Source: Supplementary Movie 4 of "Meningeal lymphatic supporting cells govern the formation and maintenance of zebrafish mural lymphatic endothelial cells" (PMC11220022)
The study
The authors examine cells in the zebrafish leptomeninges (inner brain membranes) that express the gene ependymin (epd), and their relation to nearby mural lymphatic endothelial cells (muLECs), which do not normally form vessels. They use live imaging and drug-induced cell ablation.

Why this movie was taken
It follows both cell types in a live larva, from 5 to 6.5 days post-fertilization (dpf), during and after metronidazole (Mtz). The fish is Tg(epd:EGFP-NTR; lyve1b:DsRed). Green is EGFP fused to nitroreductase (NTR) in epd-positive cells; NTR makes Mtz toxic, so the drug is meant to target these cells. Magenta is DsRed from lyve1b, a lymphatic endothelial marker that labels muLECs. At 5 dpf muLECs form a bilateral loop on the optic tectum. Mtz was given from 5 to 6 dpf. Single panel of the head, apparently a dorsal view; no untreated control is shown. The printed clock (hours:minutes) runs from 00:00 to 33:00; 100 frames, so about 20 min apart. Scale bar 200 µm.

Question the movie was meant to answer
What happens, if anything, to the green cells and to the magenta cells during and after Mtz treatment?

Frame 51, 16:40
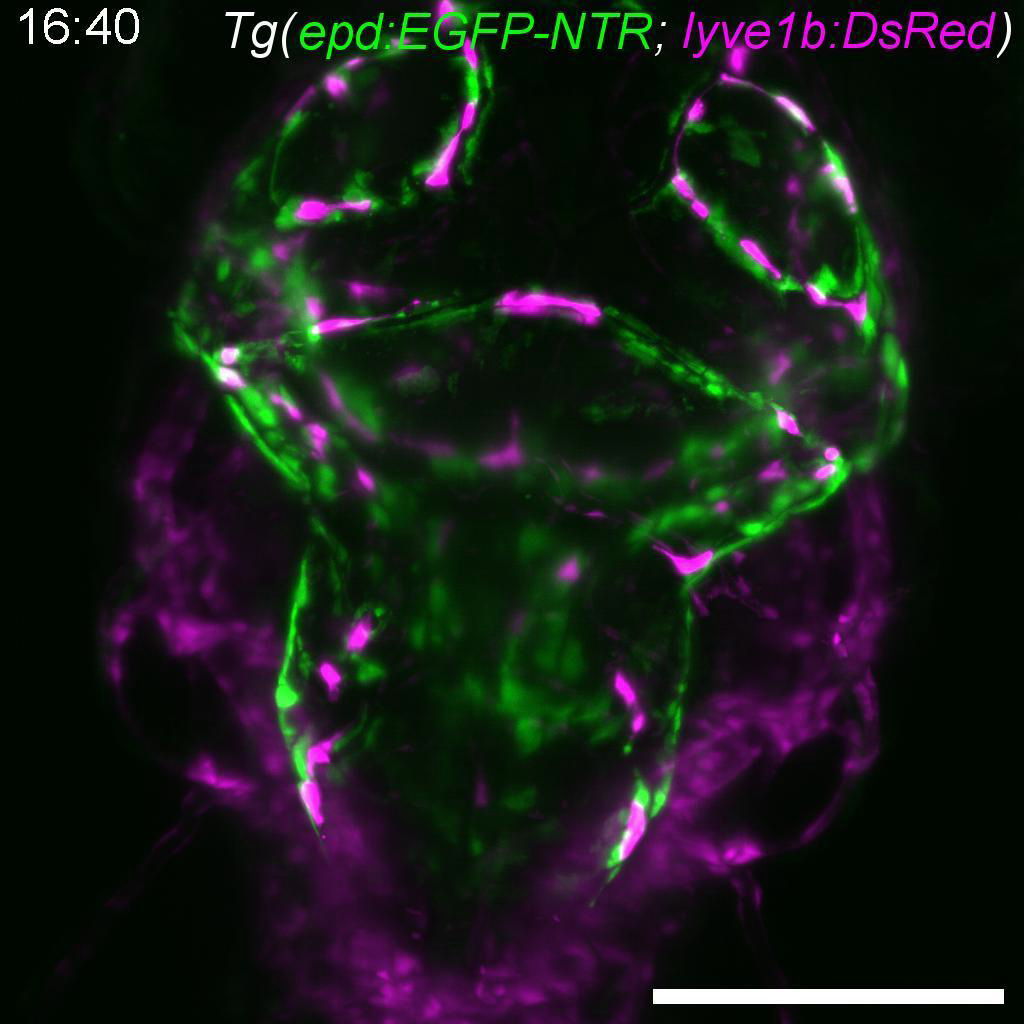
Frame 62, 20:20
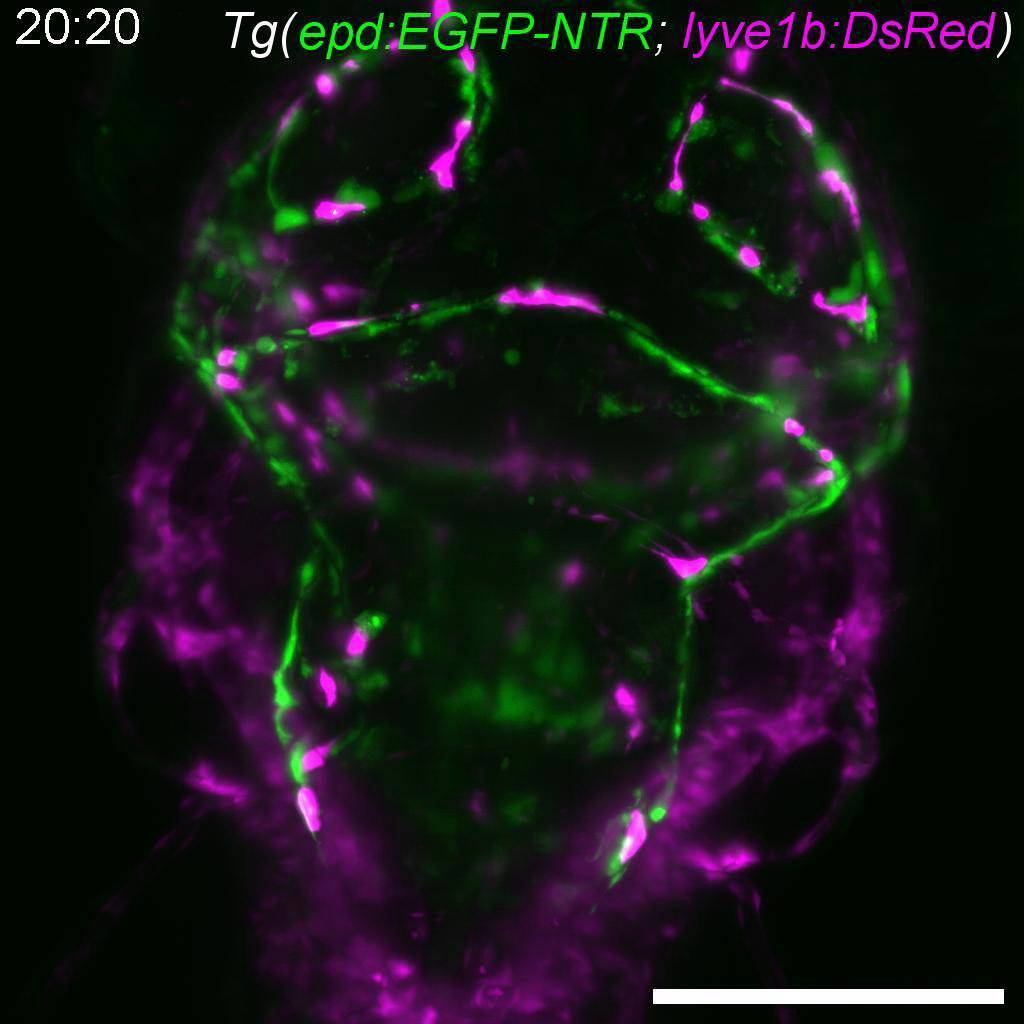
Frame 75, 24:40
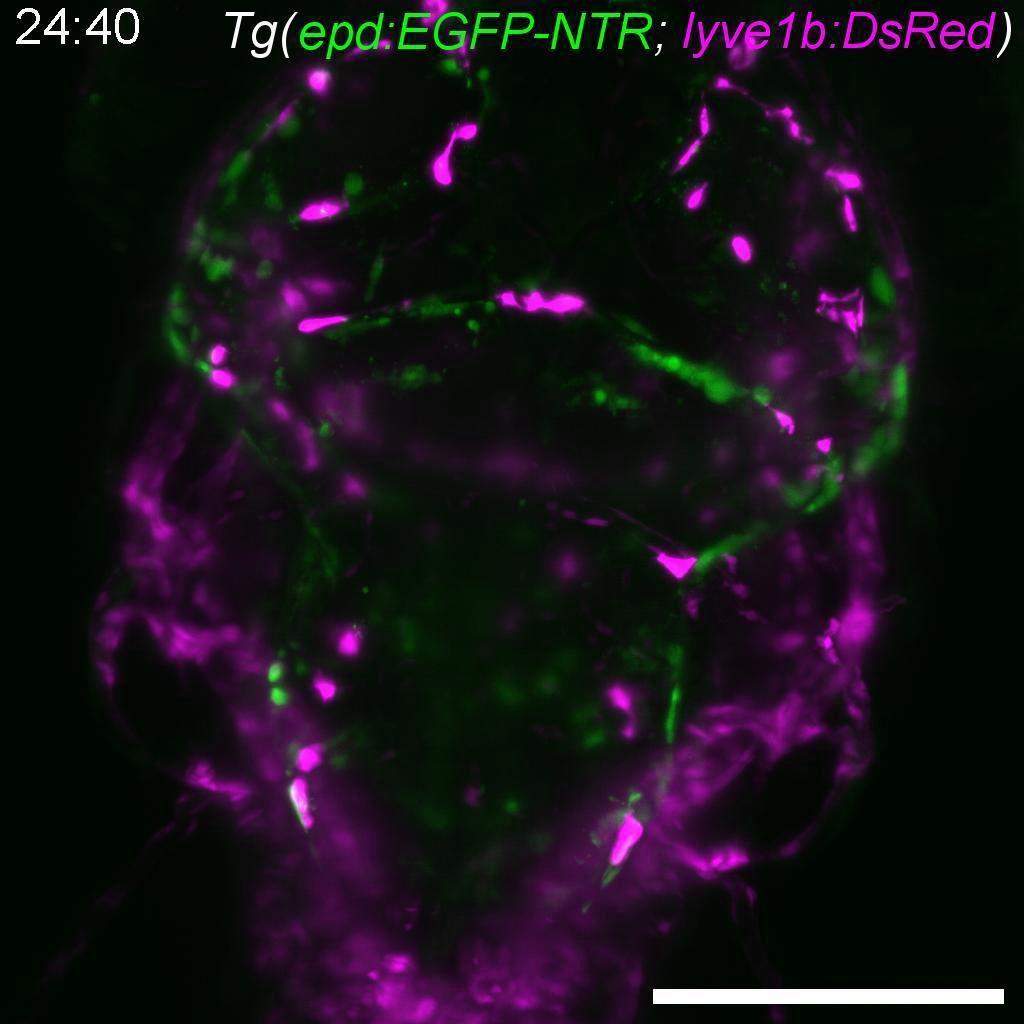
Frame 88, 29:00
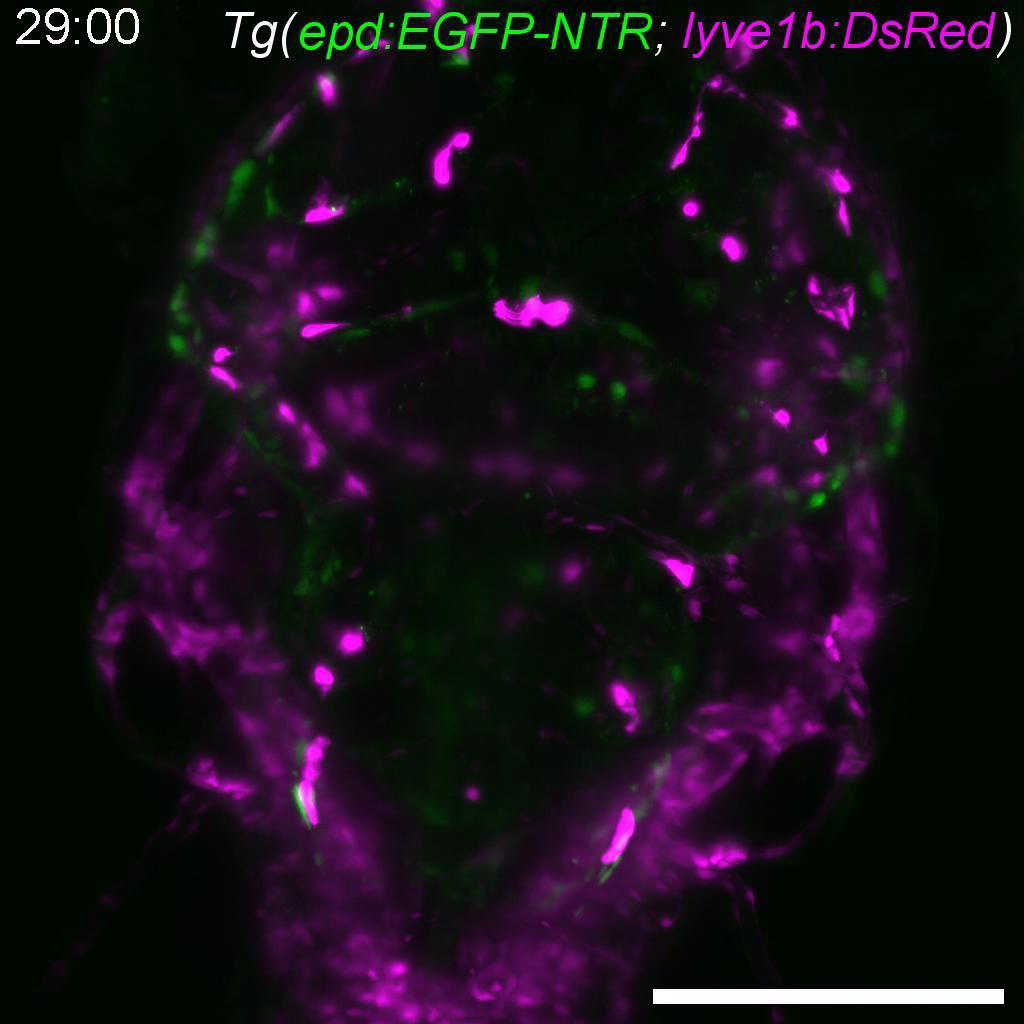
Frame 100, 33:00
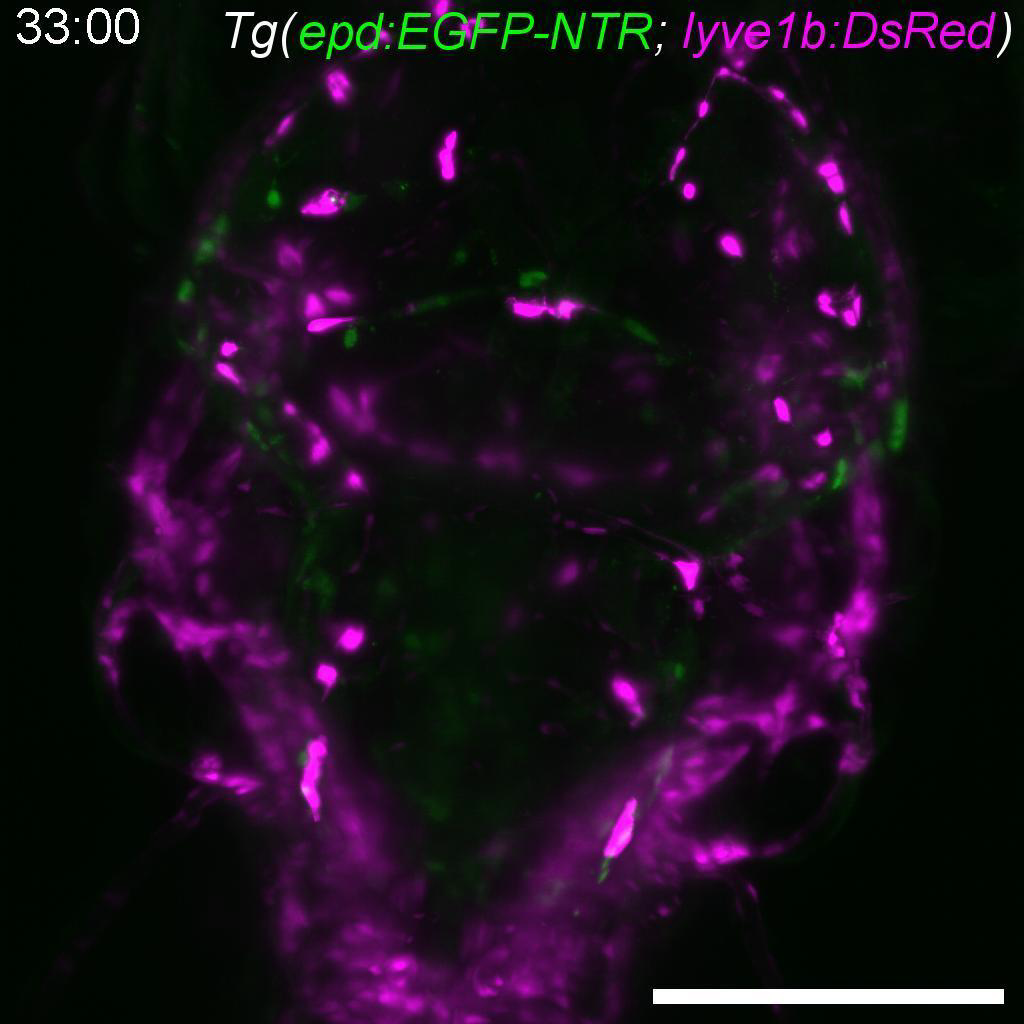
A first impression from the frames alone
A muLEC appears to take up a fragment of a dying epd neighbour and keep it for about 15 hours. An EGFP speck is at the cell's margin by 17:40, lies within its outline from 18:20, travels with it and is ringed by DsRed at 33:00. MuLECs are known to take up macromolecules, but clearing fragments of a dying meningeal neighbour would be a different cargo. EGFP is usually dimmed by lysosomal acid, so its persistence would suggest slow acidification or surface attachment. The ring is inferred from a single projected view.

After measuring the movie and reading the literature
Dying-cell fleck clings to a brain lymphatic cell
In one fish, a bright fleck that condenses from a dying supporting cell stays on, in or beside one neighbouring brain lymphatic cell for about 15 hours without fading, but the flat movie cannot show that the cell swallowed it, and for several frames the fleck lies clear of the bright cell body.

One muLEC in one fish (1 of 1 speck followed) may hold a piece of a dying neighbour; that it is inside is not shown (0 of 1). Depth, membrane, lysosome and macrophage tests cannot be run on a flattened movie, and the co-movement test came out against the claim, weakly.

The cells that wrap brain lymphatic cells die in this movie. The speck is real. A bright green epd cap lies against the muLEC at frames 37-45 and condenses into a speck about 3 µm wide by 47-53, outside the DsRed outline. It reaches the outline at frame 54, lies within it until 89, and remains at this cell to the end. Its brightness does not fall, although green puncta across the head drop from about 138 to about 8 per frame. Origin from an epd neighbour and 15 hours of association are therefore well supported.

Two parts of the claim weaken. First, the speck does not stay inside: it is outside the edge in 6 of 47 frames, by 3.6-8.5 px (2-5 µm) at 90-93, and hugs the edge until 99. Faint DsRed nearby means a thin process could still hold it. Second, co-movement is poor (step correlation about 0.3), though the cell hardly moves. The DsRed ring appears only in frames 98-100, with the speck on its edge, not in the hole. Saturation and colour compression make 'white' pixels uninformative.

Uptake is plausible because muLECs are scavengers. But photoconverted Kaede in these cells is almost gone in 80 minutes and acid dims EGFP (established knowledge), so undiminished green fits a fragment on the surface or in a fold at least as well. One free speck outside any muLEC also persists from frame 79 to 100. In Movie 3, mCherry debris overlaps a ring-shaped lyve1b cell and then moves off it, so overlap in projection does not prove uptake; unlabelled phagocytes are possible. Autofluorescent granules, known in adult muLECs, are unlikely because the speck is traced to the EGFP cap.

The paper does not mention uptake. Supplementary Fig. 7d shows TUNEL-positive bodies touching and overlying muLECs, read there only as absence of muLEC death; Fig. 5d shows similar contact. In mouse, leptomeningeal lymphatic cells engulf apoptotic red cells, so uptake here would be a new cargo in a known class. I put uptake at about 40%, attachment or trapping at about 40%.

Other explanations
1. Surface-attached or trapped debris above or below the cell (about 40%). For: exit at 90-93, steady EGFP, enwrapping anatomy, persistent free debris. Against: long stay within the projected outline.
2. Unlabelled macrophage or microglia carrying the fragment beside the muLEC (about 10%). For: in Movie 3 clusters of mCherry bodies move together over a lyve1b cell and leave, as phagocyte-carried debris would (inference). Against: this speck stays at one cell for 15 h.
3. Autofluorescent muLEC granule, known in adult fish (about 5%). For: such vacuoles fluoresce yellow. Against: the speck has little red and lies outside the DsRed before frame 54, and is traced to the EGFP cap.
4. Tracker or colour-compression artefact (<5%). Compression affects the apparent colour, but the green peak is far above background in every tracked frame.

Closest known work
Nearest: PMC11840724 (opened, passages): mouse leptomeningeal lymphatic endothelial cells adhere to and engulf apoptotic erythrocytes after subarachnoid haemorrhage. Same: related cell type taking up dying cells. Differs: mouse, blood-cell cargo, controlled assays. Left as new, if uptake were proven: zebrafish muLEC, cargo from its own support cell, long retention.
PMC5457137 (opened, passages): zebrafish BLECs/muLECs take up proteins including Kaede and pHrodo-avidin into acidic vesicles; leaves phagocytosis open. Differs: injected cargo; photoconverted Kaede almost lost in 80 min.
PMC5423774 (opened, passages): the same cells take up India ink in adults and have autofluorescent vacuoles. Differs: adult, injected particles.
PMC11561233 (opened, passages): dab2 needed for BLEC scavenging. Differs: no dying-cell cargo in passages read.
PMC8067019 and PMC13565364 (opened, passages): reviews; no report in passages read of muLECs eating dying meningeal neighbours.
PMC8584359 (search result only): amyloid-beta uptake by BLECs.

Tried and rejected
Counting green puncta inside DsRed cores against shifted masks: inside counts exceed the shifted mean in all periods, including before cell death (20.8 vs 4.1 at frames 1-20), because epd cells enwrap muLECs and red edges create green rims; so enrichment is no evidence of uptake. Late inside puncta were mostly this speck plus green parts of two hindbrain muLECs (residual epd caps or overlap). Possible second case on the right loop (about y 155, x 690): on the muLEC at frames 74-81, then net signal falls from about 1,900-2,000 to 700-1,100; the tracker may switch objects, so it is not counted. Co-movement came out against the claim, weakly. A first tracking run crashed and was redone as a check. Not run: a matched debris count in the untreated Movie 2 and a census of all muLECs.

